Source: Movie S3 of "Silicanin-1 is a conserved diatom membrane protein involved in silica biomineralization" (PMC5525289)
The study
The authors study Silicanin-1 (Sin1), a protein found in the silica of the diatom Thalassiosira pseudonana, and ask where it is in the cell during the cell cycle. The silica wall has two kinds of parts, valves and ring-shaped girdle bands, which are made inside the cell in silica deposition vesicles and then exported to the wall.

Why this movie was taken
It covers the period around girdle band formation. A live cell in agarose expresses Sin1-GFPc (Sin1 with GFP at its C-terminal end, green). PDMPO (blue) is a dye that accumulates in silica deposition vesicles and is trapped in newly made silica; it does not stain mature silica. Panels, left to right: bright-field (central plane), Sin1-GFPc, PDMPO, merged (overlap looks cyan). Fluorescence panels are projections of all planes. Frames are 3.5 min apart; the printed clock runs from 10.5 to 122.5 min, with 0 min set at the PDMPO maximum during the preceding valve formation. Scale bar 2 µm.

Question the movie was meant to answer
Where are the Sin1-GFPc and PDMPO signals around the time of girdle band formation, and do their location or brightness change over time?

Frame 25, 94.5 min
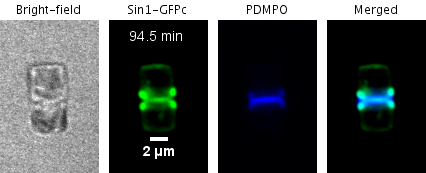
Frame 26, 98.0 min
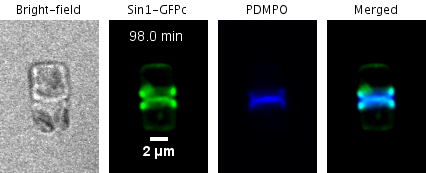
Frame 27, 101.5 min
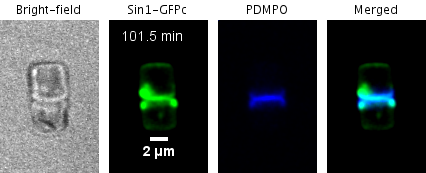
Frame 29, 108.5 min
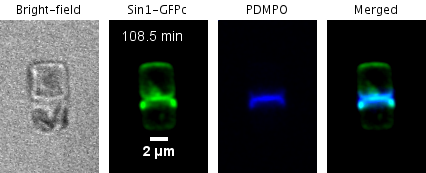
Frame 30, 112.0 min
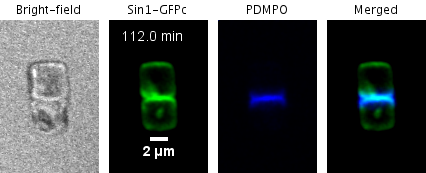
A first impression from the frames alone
The Sin1 ring clears from one flank and piles up on the other before the outline fills. Seen: at 98 min the first daughter has two Sin1 rim spots joined by a weak span. At 101.5 min the far spot and the span are gone, and one very large knot with an inward lobe sits at the opposite rim, while the far end of the cell outline is still dim. At 105 min the knot has shrunk and the outline is bright. The sibling's spots do not change. Inference: Sin1 may not simply pour from an opened SDV into plasma membrane. The ring may open at one point and retract as membrane, or be retrieved into a compartment that then feeds the plasma membrane. In reported valve exocytosis the inner SDV membrane becomes plasma membrane and the outer one is discarded; the knot could be such surplus or retrieved membrane. I know of no established one-sided intermediate for girdle bands, but I cannot claim it is new. The sibling showed no knot, so it may be too brief to catch or not required.

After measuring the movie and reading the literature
Silica-ring membrane protein can leave one side first
When a diatom exports a newly made ring of silica wall, a protein of the membrane around that ring had left one side of the cell before the other in two of the four export events that could be seen, and piled up strongly on the remaining side in one of them.

A new girdle band is made in a ring-shaped vesicle whose membrane carries Sin1. Side on, the ring appears as two spots at the flanks. The paper says that on export the ring signal drops and the plasma membrane brightens. Missing tests come first: no fast 3D imaging, membrane marker or unclipped S3 data exist here, so how the membrane moves is untested.

The sighting is real. In the upper daughter of S3 at 101.5 min the right spot falls from 164 to 43 and most of the span goes, while the left spot's clipped area rises from 10 to 78 pixels. The far outline is unchanged (85, 84), then 148 a frame later. The sibling keeps both spots. The amount gained on the left is unreliable: pixels are clipped, the frame reads brighter overall, and a Sin1 compartment often lies there.

A second cell, in S2, is unclipped at the key frames. Its lower daughter loses the left spot to background at 190 min, while the right spot becomes a streak on the wall that fades away from mid-cell. The left wall does not brighten and the whole-cell sum is flat. But the right block gains only 730 of 2,690 units lost on the left, and its peak falls from 149 to 106. So S2 repeats the one-sided loss, not the knot.

The count is four girdle exports in two cells: two clearly one-sided, one ambiguous, one without an intermediate. A strong knot was seen once. S1 is the same recording as S3.

PDMPO falls at both upper corners in the S3 frame, which suggests the vesicle had opened on both sides. This is one event, the left value (53) is close to its 91-min value (55), and GFP leak is possible; relative to the sibling, both sides do fall.

I conclude that export can proceed from one flank to the other, and probably ends in the plasma membrane at the remaining flank. Whether the membrane is pulled across, or the two flanks simply fuse at different times, is open. Retrieval into a feeding compartment is not supported by S2 and not excluded in S3.

Fig. 4 skips these frames; Fig. S8 pools the flanks, and as its key is drawn it does not confirm redistribution. PMC9886994 describes stepwise membrane removal from valves, and PMC5647440 static girdle rings. Seven searches, limited to open papers, found no one-sided girdle step. What is left as new is narrow: sequential loss of an SDV membrane protein around a girdle band, in two cells.

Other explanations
1. Uniform fading around the ring: about 5% for the two clear events (opposite or unequal change on the flanks); open for S3 lower daughter, and possible for S2 upper.
2. Mobile Sin1 compartment near the rim makes the knot: about 60% as a contributor in S3 (same-side knots earlier); about 10% as the whole story, since it does not remove the right spot and span.
3. Retrieval into a compartment that feeds the plasma membrane: about 15%. For: S3 lobe, paper's retrieval scenario for valves. Against: S2 streak is on the wall with no lobe at that flank. Not excluded in S3.
4. Asynchronous fusion: the emptied flank simply fuses first and its Sin1 disperses quickly, the other flank follows, no retraction. About 35%; S2's small right gain and flat whole-cell sum fit this. Against: wall beside the emptied flank does not brighten in S2 and only slightly in S3; S3 left gain.
5. Drift, focus, projection or clipping: under 5% for the one-sided loss (drift about a pixel or two in a check, sibling intact, S2 unclipped); substantial for S3 amounts.
6. One-sided proteolysis: under 10%; whole sum flat in S2.

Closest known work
Nearest: PMC9886994 (opened by passages): valve export in two diatoms; distal membranes detach and disintegrate, proximal SDV membrane becomes plasma membrane, no endocytic retrieval seen; some T. pseudonana valves partly covered by SDV membrane. Same: stepwise removal of membrane from silica. New here: one flank of a girdle ring loses its SDV protein before the other.
PMC5525289 (source, opened): same recordings; ring loss and plasma-membrane gain, no one-sided step found.
PMC5647440 (opened by passages): SAP3-GFP on a forming girdle band, absent from mature ones; no export sequence in passages read.
PMC6599040 (opened, searched for exocytosis and time-lapse, no match).
PMC13652820, PMC11385223, PMC6124563: search results only.

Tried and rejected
- Unclipped values from S1: pixel-identical to S3, same clipping.
- S1 as repeat: rejected.
- S3 lobe as new retrieved membrane: unproven, compartment already there.
- S2 as a repeat of the pile-up: rejected; the remaining peak falls and the block gains 8%.
- S2 upper daughter at 193.8 min: left block 6,609->8,457, right 7,961->5,629, but the left ring spot is also gone and the signal lies at the valve corner where Sin1 compartment material already lay; counted as ambiguous.
- Left wall strip in a check misplaced (zeros), redone in a check.
- Valve export in S1 and S2: viewed, not measured, no claim.

